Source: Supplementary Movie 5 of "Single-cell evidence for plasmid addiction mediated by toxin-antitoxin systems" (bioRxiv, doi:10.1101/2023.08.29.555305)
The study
The authors built a mini-F plasmid carrying an I-SceI cutting site, so that arabinose, which switches on the I-SceI enzyme from a second plasmid (pSce), cuts and removes it. They clone different toxin-antitoxin systems into it and film single Escherichia coli cells.

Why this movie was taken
It is one of a series, one per system. Here (label "parDE") the curable plasmid carries parDE, whose toxin is a gyrase inhibitor. FN053 cells (MG1655 background) are in a microfluidic plate, perfused from time 0 with MOPS medium containing 0.4% arabinose and chloramphenicol. Phase contrast is grey; SopB-mNeongreen (green) marks the plasmid as foci; HU-mCherry (red) marks the chromosome; sulA-bfp (fire colour scale) reports the SOS response to DNA damage. Two fields are shown side by side; how they differ is not stated. One image every 15 min; printed clock 00:00:00 to 16:00:00 (h). Scale bar length not stated for the movie.

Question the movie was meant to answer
What happens to growth, division, cell shape and the reporters when cells are made to lose a parDE plasmid?

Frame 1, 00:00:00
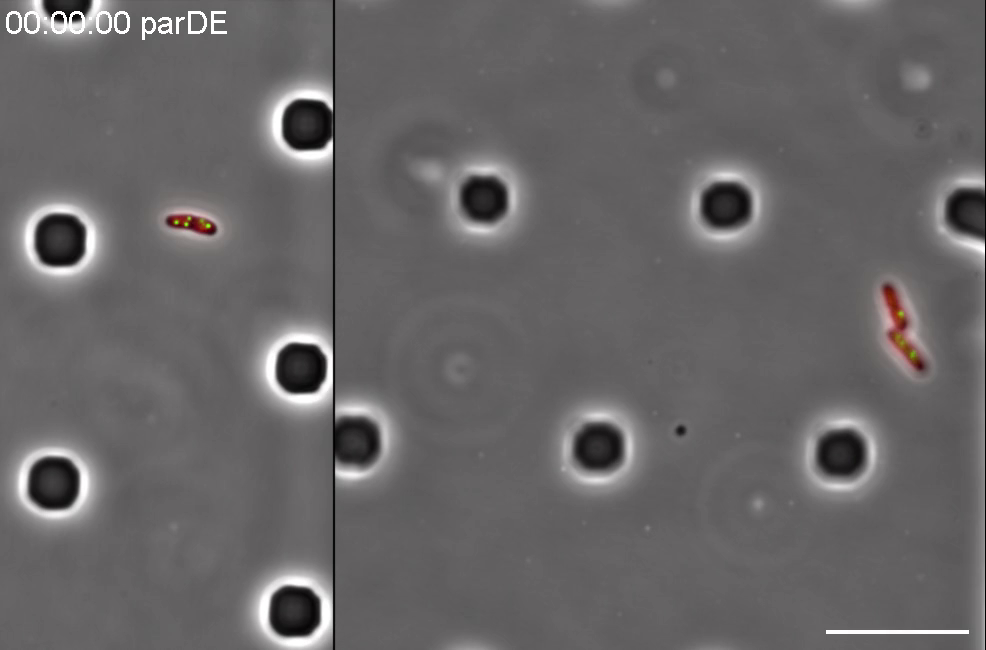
These E. coli cells still carry the mini-F plasmid and, with it, both halves of the parDE module: ParE, a stable toxin that poisons DNA gyrase, and ParD, the antitoxin that binds and neutralises it. In other work ParD is degraded faster than ParE, so a plasmid-bearing cell stays safe only by making ParD continually. Mini-F is a low-copy plasmid, and SopB loads onto its centromere so that the Sop system can distribute copies to both daughters; each SopB-mNeongreen focus therefore marks one plasmid or a small cluster.

Arabinose has just arrived and should induce I-SceI to cut the plasmid, ending ParD resupply. The test is whether leftover ParE is then freed to act. If it is, poisoned gyrase should leave broken DNA, RecA should trigger SOS, and SulA should block FtsZ, so cells would elongate without dividing. Chloramphenicol presumably selects for pSce.

For now the cells look healthy. The lone cell holds about four distinct foci, and the touching pair, probably sisters just after division, hold one clear focus and two or more fainter ones. All three are short rods, HU-mCherry shows DNA along most of their length, and no sulA-bfp signal is evident: curing and SOS have not visibly begun.

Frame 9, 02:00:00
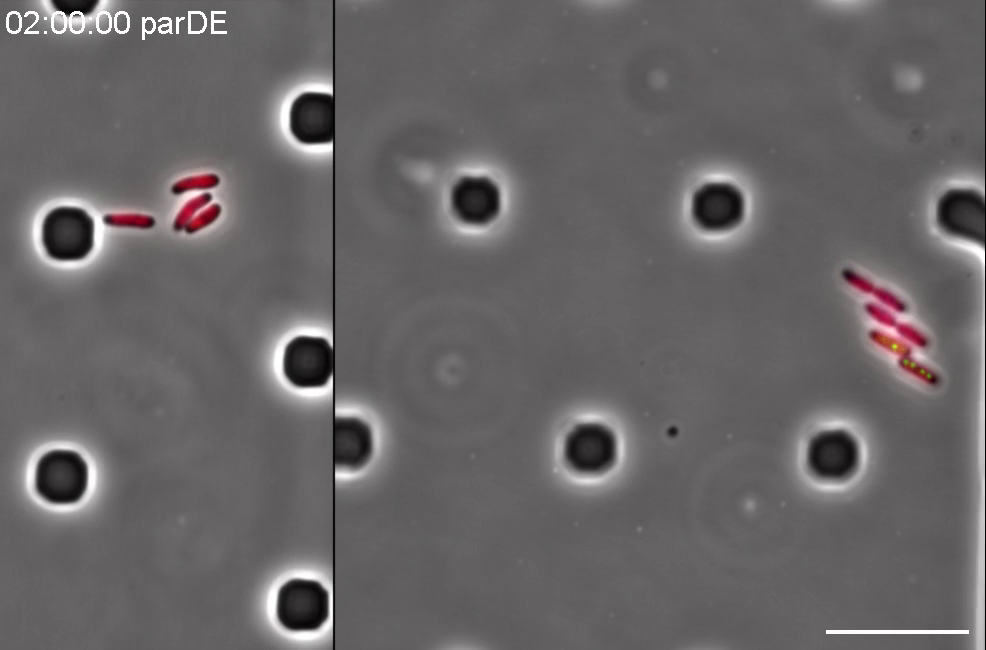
I-SceI has now destroyed the plasmid in most of these cells, but freed ParE has not yet stopped them. In the lone cell's lineage, one daughter had lost all SopB foci by 00:45 while its sister kept two, and both were focus-free by 01:00. Both daughters then divided, giving four short rods by 01:45, so growth and division outlast plasmid loss by at least one generation. Probably enough inherited ParD remains to keep ParE bound, or gyrase damage takes time to build up.

Curing is uneven in the pair. The upper sister lost its foci by 00:15; it has since divided, and both daughters are constricting again. The lower sister has divided into one cell with about four foci and another with a single bright focus over hazy SopB. That cell showed three or four foci at 01:45, so its count and haze swing from frame to frame, probably because plasmids move in and out of focus rather than because they have been cut. Focus-free cells are losing their diffuse signal, as expected if SopB is diluted or degraded without resupply. A faint tint in the upper lineage could be this loss or weak early sulA-bfp; clear SOS is not visible.

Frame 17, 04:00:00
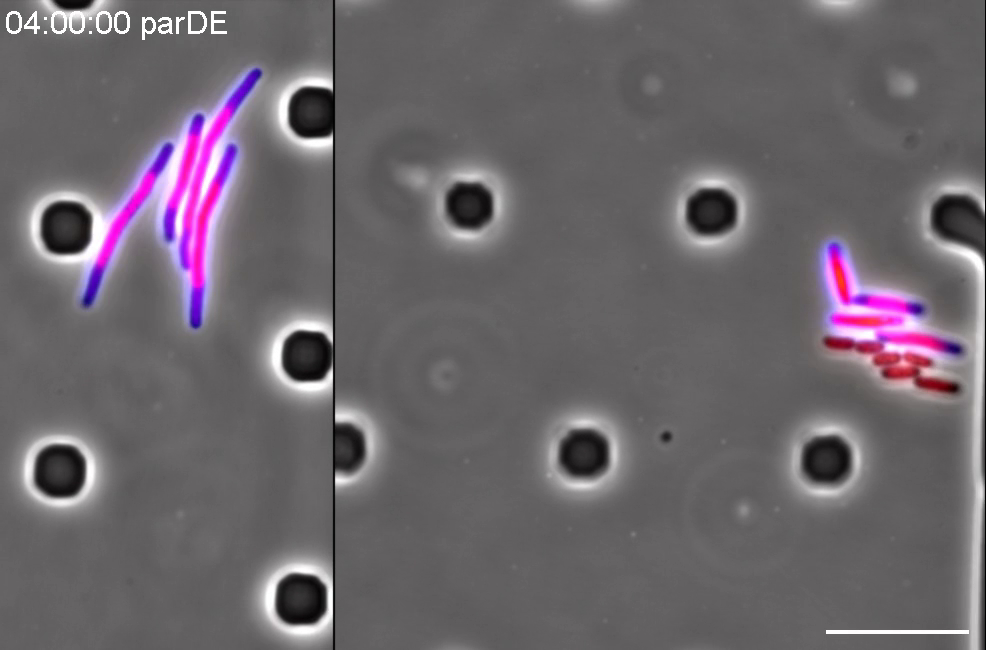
Losing the plasmid has now thrown the early-cured cells into SOS arrest, probably because ParD decayed and freed ParE to poison gyrase. The lone cell's four descendants, focus-free since 01:00, show sulA-bfp faintly at 02:15 and clearly by 02:30, then brighten steadily. None divides again, yet each is about three to five times its 01:45 length by 04:00, so growth continues while division is blocked, as expected if SulA holds back FtsZ. HU-mCherry stays as one central mass with DNA-free ends: the chromosomes are not separating, probably because poisoned gyrase stalls replication and leaves sister DNA linked.

In the pair, the upper sister's four descendants also turn on SOS and stop dividing, so their earlier tint was probably early sulA-bfp. The lower sister's two daughters were cured in turn, one by 02:30 and the other by 03:00. Cells of both still completed divisions, leaving six short rods without visible SOS. They share the arabinose and chloramphenicol and their plasmid has been cut too, so neither explains the arrest; time since curing fits better. In the study's companion empty-vector movie, most cells likewise lose their foci yet keep dividing as short rods, with SOS in only a minority, which points to parDE.

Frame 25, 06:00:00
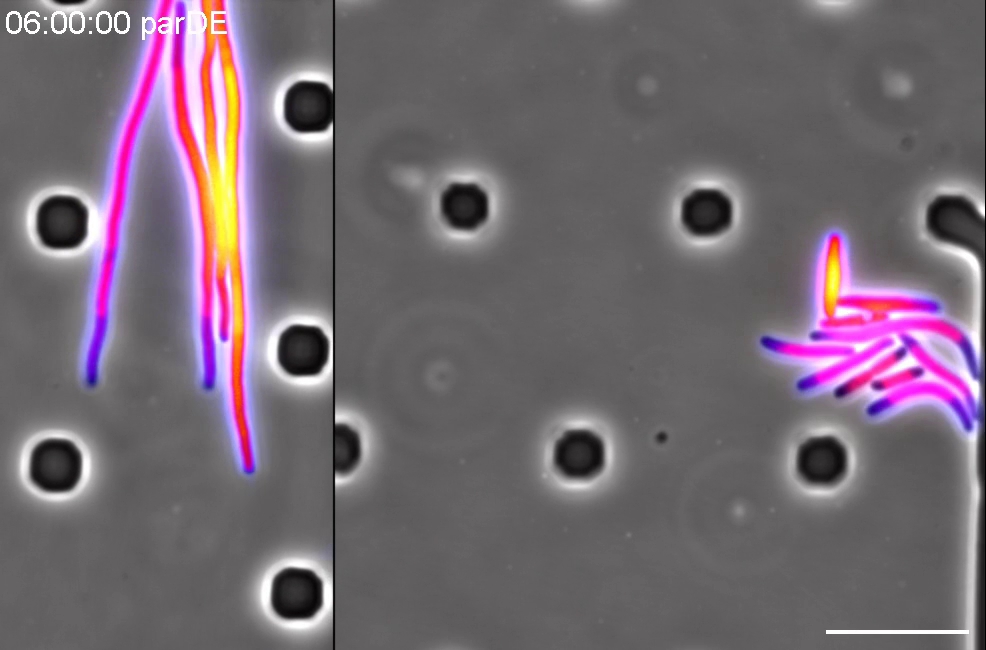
The late-cured cells have now entered the same SOS arrest, which strengthens the case that time since plasmid loss roughly sets when ParE acts. The lower sister's descendants, focus-free since 02:30 to 03:00, were still short and SOS-dark at 04:15. They switch on sulA-bfp around 05:00 to 05:45, about two to three hours after curing against roughly an hour and a half in the lone cell's lineage. Most then lengthen two- to threefold without visible division, leaving DNA-free poles; two lag, shorter and dimmer. One laggard comes from the daughter cured first, so time alone does not fix the onset; siblings probably inherit different amounts of ParD and ParE.

The lone cell's descendants keep elongating into filaments that outgrow the field. Their SOS deepens unevenly, partly exaggerated where filaments touch. In the clearest filament the HU-mCherry mass stretches as the cell grows but never splits, so DNA synthesis may continue, or the nucleoid may just spread; complete replication arrest, suggested earlier, is less certain.

Two of the upper sister's descendants stall. One becomes very bright yet barely lengthens. The one beside it stops growing, and from about 04:15 a pale gap cuts off a small labelled piece at one end, so its cytoplasm is no longer continuous. Strong SOS therefore does not guarantee filamentation; damage may also be limiting growth.

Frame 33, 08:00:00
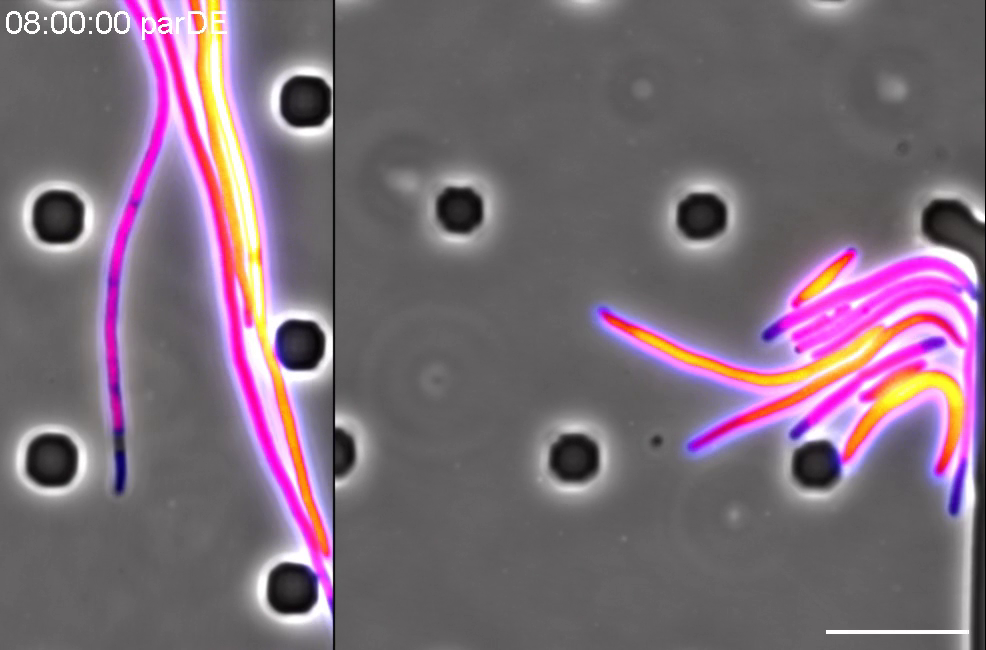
The cells cured of parDE are now diverging: most still grow without visible division, but their DNA damage responses no longer rise together. Among the late-cured cells, two filaments brighten strongly in sulA-bfp, mainly after 06:45, and one lengthens roughly threefold. Neighbours at similar times since curing change less. ParE release alone therefore doesn't set SOS strength; cells probably differ in inherited toxin or in breaks and repair. One of the two laggards is now a filament too, so its arrest was delayed rather than avoided.

The early-cured bright rod has stopped elongating and dims slightly, suggesting its synthesis is failing, though bleaching could contribute.

In the lone cell's lineage, the brightest filaments intensify further. The dimmer, clearest one now shows several gaps in HU-mCherry by 08:00, which it lacked at 06:00. Its chromosomes may be starting to separate, perhaps because some gyrase still works, but fragmentation or uneven compaction is possible. An empty-looking break just behind its DNA-free tip is new at 08:00, lacking both DNA and sulA-bfp. Cytoplasm is interrupted there, either by a septum or by shrinking back from the wall; division isn't established.

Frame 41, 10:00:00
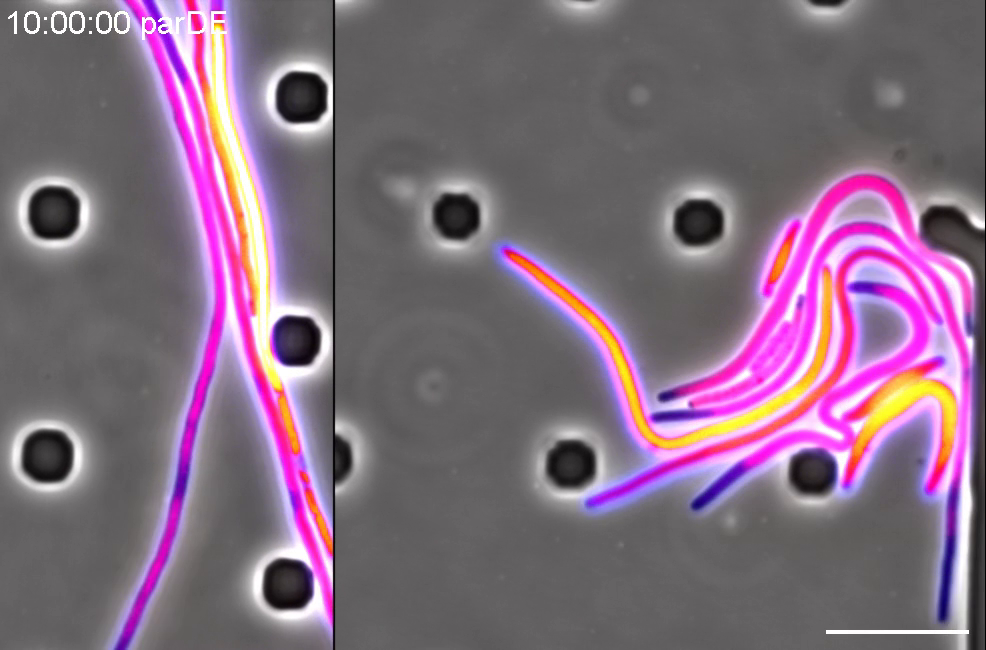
ParE-poisoned cells keep building envelope faster than they fill it with DNA. Among late-cured filaments, the HU-mCherry-poor pole beside the wall lengthens more than twofold, with only one faint DNA patch entering it by 09:30, and the pole beside the lower post also extends well beyond its nucleoid. Wall synthesis therefore continues while DNA replication, segregation or spreading lags, probably because gyrase remains compromised. Growth against neighbours and the wall bends several filaments into loops.

SOS strength still doesn't predict growth. The brightest long filament extends by roughly half or more, whereas the equally bright arched cell barely lengthens and the early-cured rod stays stalled and dims. Another growing filament loses sulA-bfp toward its free end, perhaps through dilution as it grows or reduced promoter activity, so dimming alone doesn't show repair.

In the lone cell's lineage, the clear filament's empty break has closed by 08:15, and the tip grows out of view with DNA-poor stretches behind it. A neighbouring filament opens a similar empty stretch at 08:15 to 08:30 that is gone by 08:45. Such short-lived breaks fit cytoplasm briefly retracting from the wall better than septa. From 08:30 the contents of a bright filament fall into separate labelled blocks, and these gaps persist, so its chromosomes may be dividing into separate masses or its cytoplasm may be partitioned.

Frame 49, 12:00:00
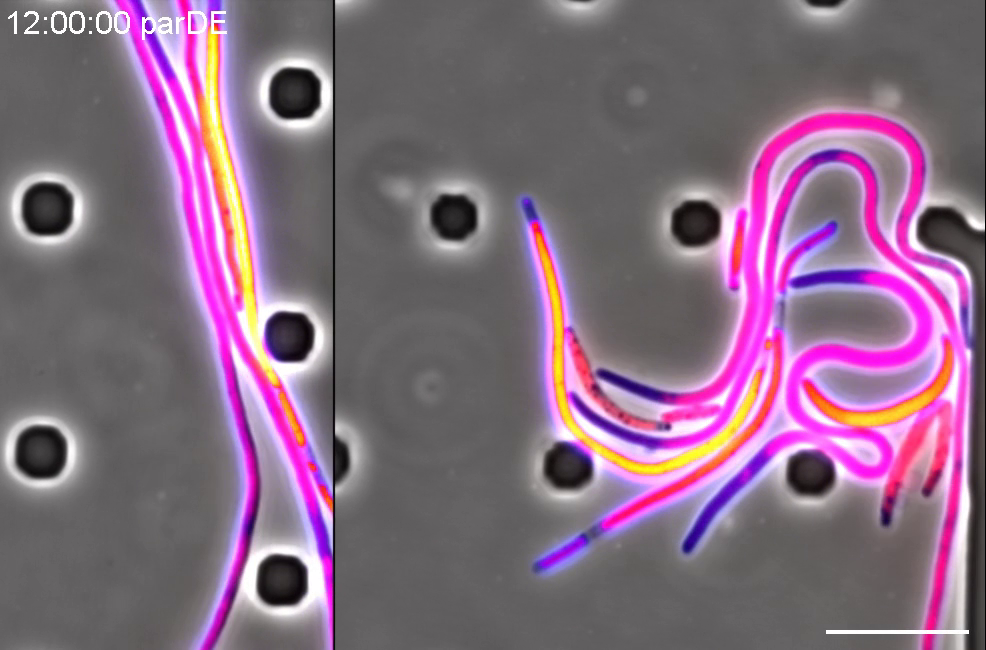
Some ParE-affected cells now appear to die, so for them the arrest has become terminal. The strongly SOS-positive arched cell, which had nearly stopped lengthening, is intact at 11:30 and collapsed by 11:45: it abruptly loses sulA-bfp, turns pale and granular, and loses the phase contrast of intact cytoplasm. Its envelope probably failed, releasing soluble BFP while some HU-mCherry remains. A weaker-SOS cell among the bundled filaments becomes similarly granular more gradually, from about 10:15, so high SOS isn't required for this fate. The neighbouring crescent cell stays bright.

Other filaments keep growing into wider loops. One develops, by 10:30, an empty-looking stretch near each end, lacking DNA and sulA-bfp, with labelled cytoplasm on both sides. Unlike the brief breaks seen around 08:00 to 08:30, these last. Free BFP would mix through continuous cytoplasm, so the end pieces are cut off, either by septa, if SulA's division block is leaky, or by cytoplasm pulling back from the wall and pinching apart. The dimmer free end I attributed to dilution or reduced promoter activity may therefore be a separate compartment. The brightest long filament also gains a sharply dimmer tip, perhaps similarly partitioned.

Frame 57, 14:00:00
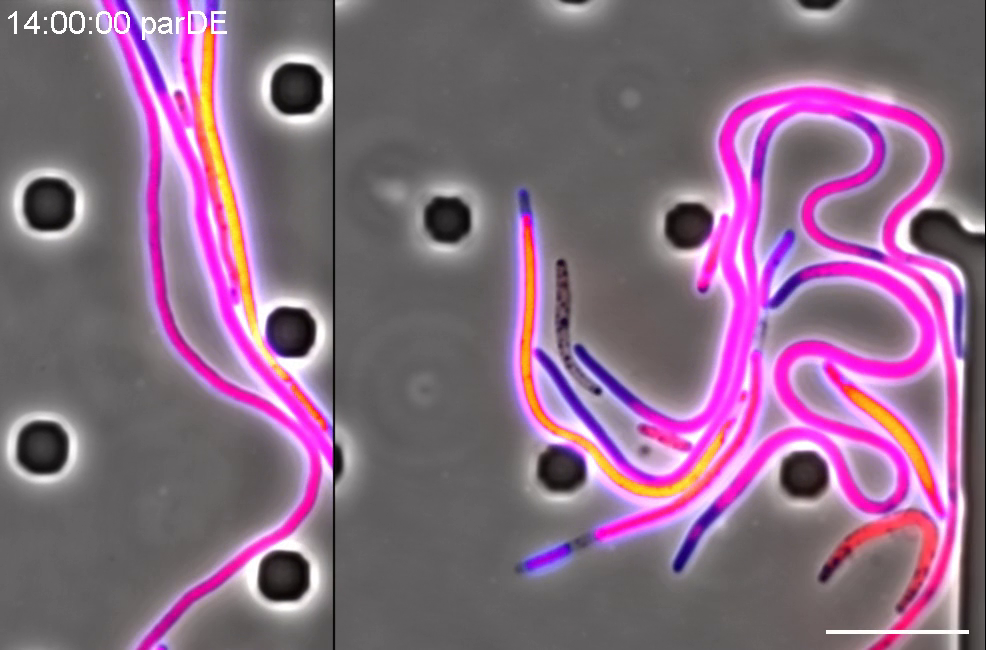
The cured population has split into dead cells and filaments that still build envelope. The weaker-SOS cell that had turned granular now loses nearly all its HU-mCherry, mostly by 13:00, leaving a dark, speckled husk that keeps its shape; its DNA and HU have probably leaked out or been degraded, while the peptidoglycan persists. The collapsed arched cell still retains much of its HU-mCherry, so contents are lost at different rates after death.

Surviving filaments keep lengthening and buckling: the inner loop folds into an S, and the clear filament in the lone cell's lineage bows outward. sulA-bfp falls steadily in the brightest filament and the early-cured rod, while the crescent stays at its brightest until about 13:00 before fading. Growth could dilute BFP in the filament but not in the stalled rod, where failing synthesis or bleaching fits better.

The cut-off ends neither separate nor grow. At the free end, the empty stretch widens by about half while the labelled piece beyond it shortens slightly and an empty cap opens at its pole, so cytoplasm is shrinking away from a wall that stays in place. Partitioning hasn't restored productive division.

At 14:00 one short rod with little sulA-bfp appears between the lone lineage's filaments, near where they leave the field.

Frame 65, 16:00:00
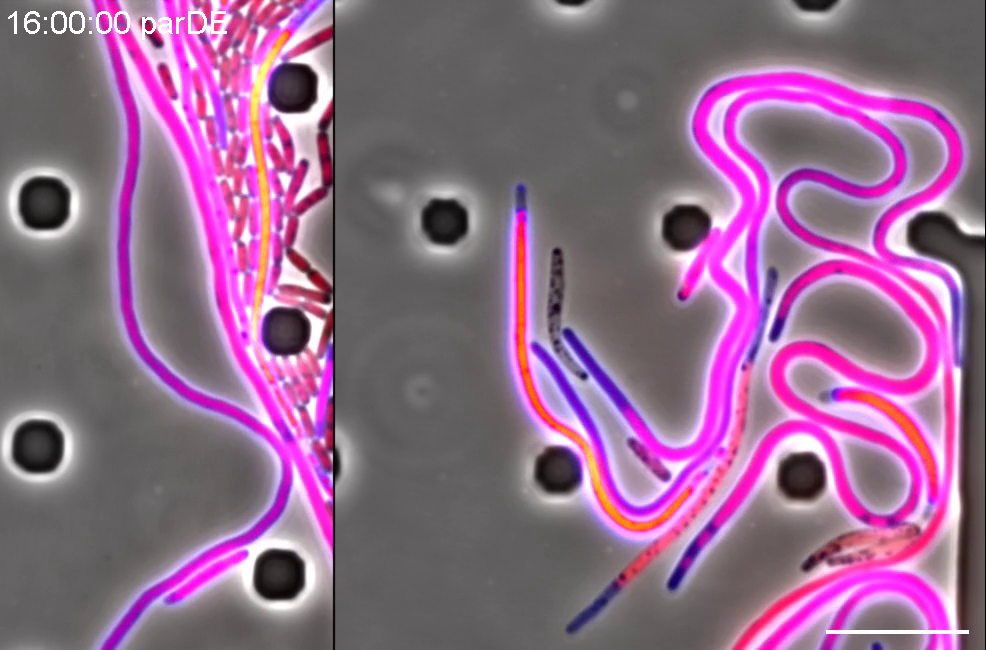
A third class of cells now crowds in beside the arrested filaments: short rods with compact HU-mCherry nucleoids and mostly low sulA-bfp. A few more join the first along the lone cell's lineage from 14:15, then dozens crowd in by 15:45, too fast for local division, so most were probably pushed in from outside. Their origin and plasmid status are unseen. They could be escapers that kept an uncut plasmid or lost ParE activity, or progeny of recovered filaments; in the study's companion ccdAB movie, some filaments do chop themselves into short rods. Their abundance suggests the medium still supports division, so the filaments' arrest is unlikely to be general chamber failure.

Death also reaches a long filament in the other field: by 14:45 its body has lost sulA-bfp and turned granular. The empty stretch near its free end widens sharply at 14:30 and closes by 14:45, as the end piece abruptly dims and spreads into the space. That piece stays smooth, with a sharp border to the dead body, so a membrane probably separates them, but it too is affected. The arched corpse shrivels, a small granular cell loses its HU-mCherry, and the crescent dims and gains an empty-looking tip. The lone lineage's clear filament dims too, but without separating into daughters, so this isn't evidence of recovery.

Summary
ParDE makes cells depend on the plasmid that encodes it: ParD, the antitoxin, must be replenished to restrain ParE, the gyrase poison. At 00:00, short rods carry SopB-marked plasmids and show no evident SOS. The lone cell's lineage loses its foci by 01:00 yet divides once more, probably protected by inherited ParD. By 02:30 its four descendants clearly express sulA-bfp and have stopped dividing while still elongating, with HU-marked DNA held centrally. Cells cured by 02:30 to 03:00 also divide after losing their foci, then follow at 05:00–05:45. The lag is roughly one and a half to three hours.

From 06:00 most cells become filaments whose envelope outgrows their nucleoids, leaving long DNA-poor poles; by 12:00 many have buckled into loops. A few stall while short. Some then appear to die, turning granular and losing sulA-bfp (one by 11:45, another by 14:45), and husks can later lose HU-mCherry. From 14:00 short, mostly SOS-low rods of unseen origin enter one field.

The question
Losing the parDE plasmid is followed, after about two hours, by SOS induction, a division block, filamentation, poor chromosome separation and some death, while envelope growth often continues for many hours. The movie answers the descriptive question clearly. The 04:00 frame is the best evidence: early-cured cells are elongated and sulA-bfp-positive beside recently cured, short, SOS-dark neighbours. The 08:00 and 12:00 frames show filaments and deaths, and 16:00 shows persistent arrest.

It answers the cause only partly. This movie has no internal control, but in the companion empty-vector movie cells lose their foci and most keep dividing as short rods, crowding the field by 08:00. A minority there still turn on sulA-bfp, so a lone SOS-positive cell is not proof of ParE; arrest of all the followed cells is much stronger evidence. ParE release fits the delay: in other work ParD is degraded within minutes while ParE stays stable for two hours (PMC6191456), and ParE toxins cause DNA breaks and filaments (PMC11925232). Toxin, antitoxin and gyrase activity are not measured here.

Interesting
Empty-looking stretches interrupt the cytoplasm of some filaments. Around 08:00–08:30 they close within half an hour; from 10:15–10:30 others last for hours, widening as the end piece shrinks, and one closes when its body dies. Cytoplasm may be retracting from the wall, with or without septa formed despite SOS. Confident of the interruptions, unsure of septa; test with membrane dye, FtsZ imaging, BFP photobleaching and a sulA deletion.

SOS strength does not predict fate. Bright cells stall, grow or collapse, and a dimmer one also dies. Toxin dose or the extent of DNA breakage may decide. The mismatch is clear, its cause a guess; track a ParE titration alongside a DNA-break marker and propidium iodide.

Short, SOS-low rods crowd in at 14:00–16:00. They could be escapers with uncut plasmid or inactive ParE, or progeny of recovered filaments, as some ccdAB filaments in a companion movie produce. Their presence is certain, their origin is not. Film a wider area, then recover them, check for plasmid and sequence the I-SceI site, parE and the gyrase genes.

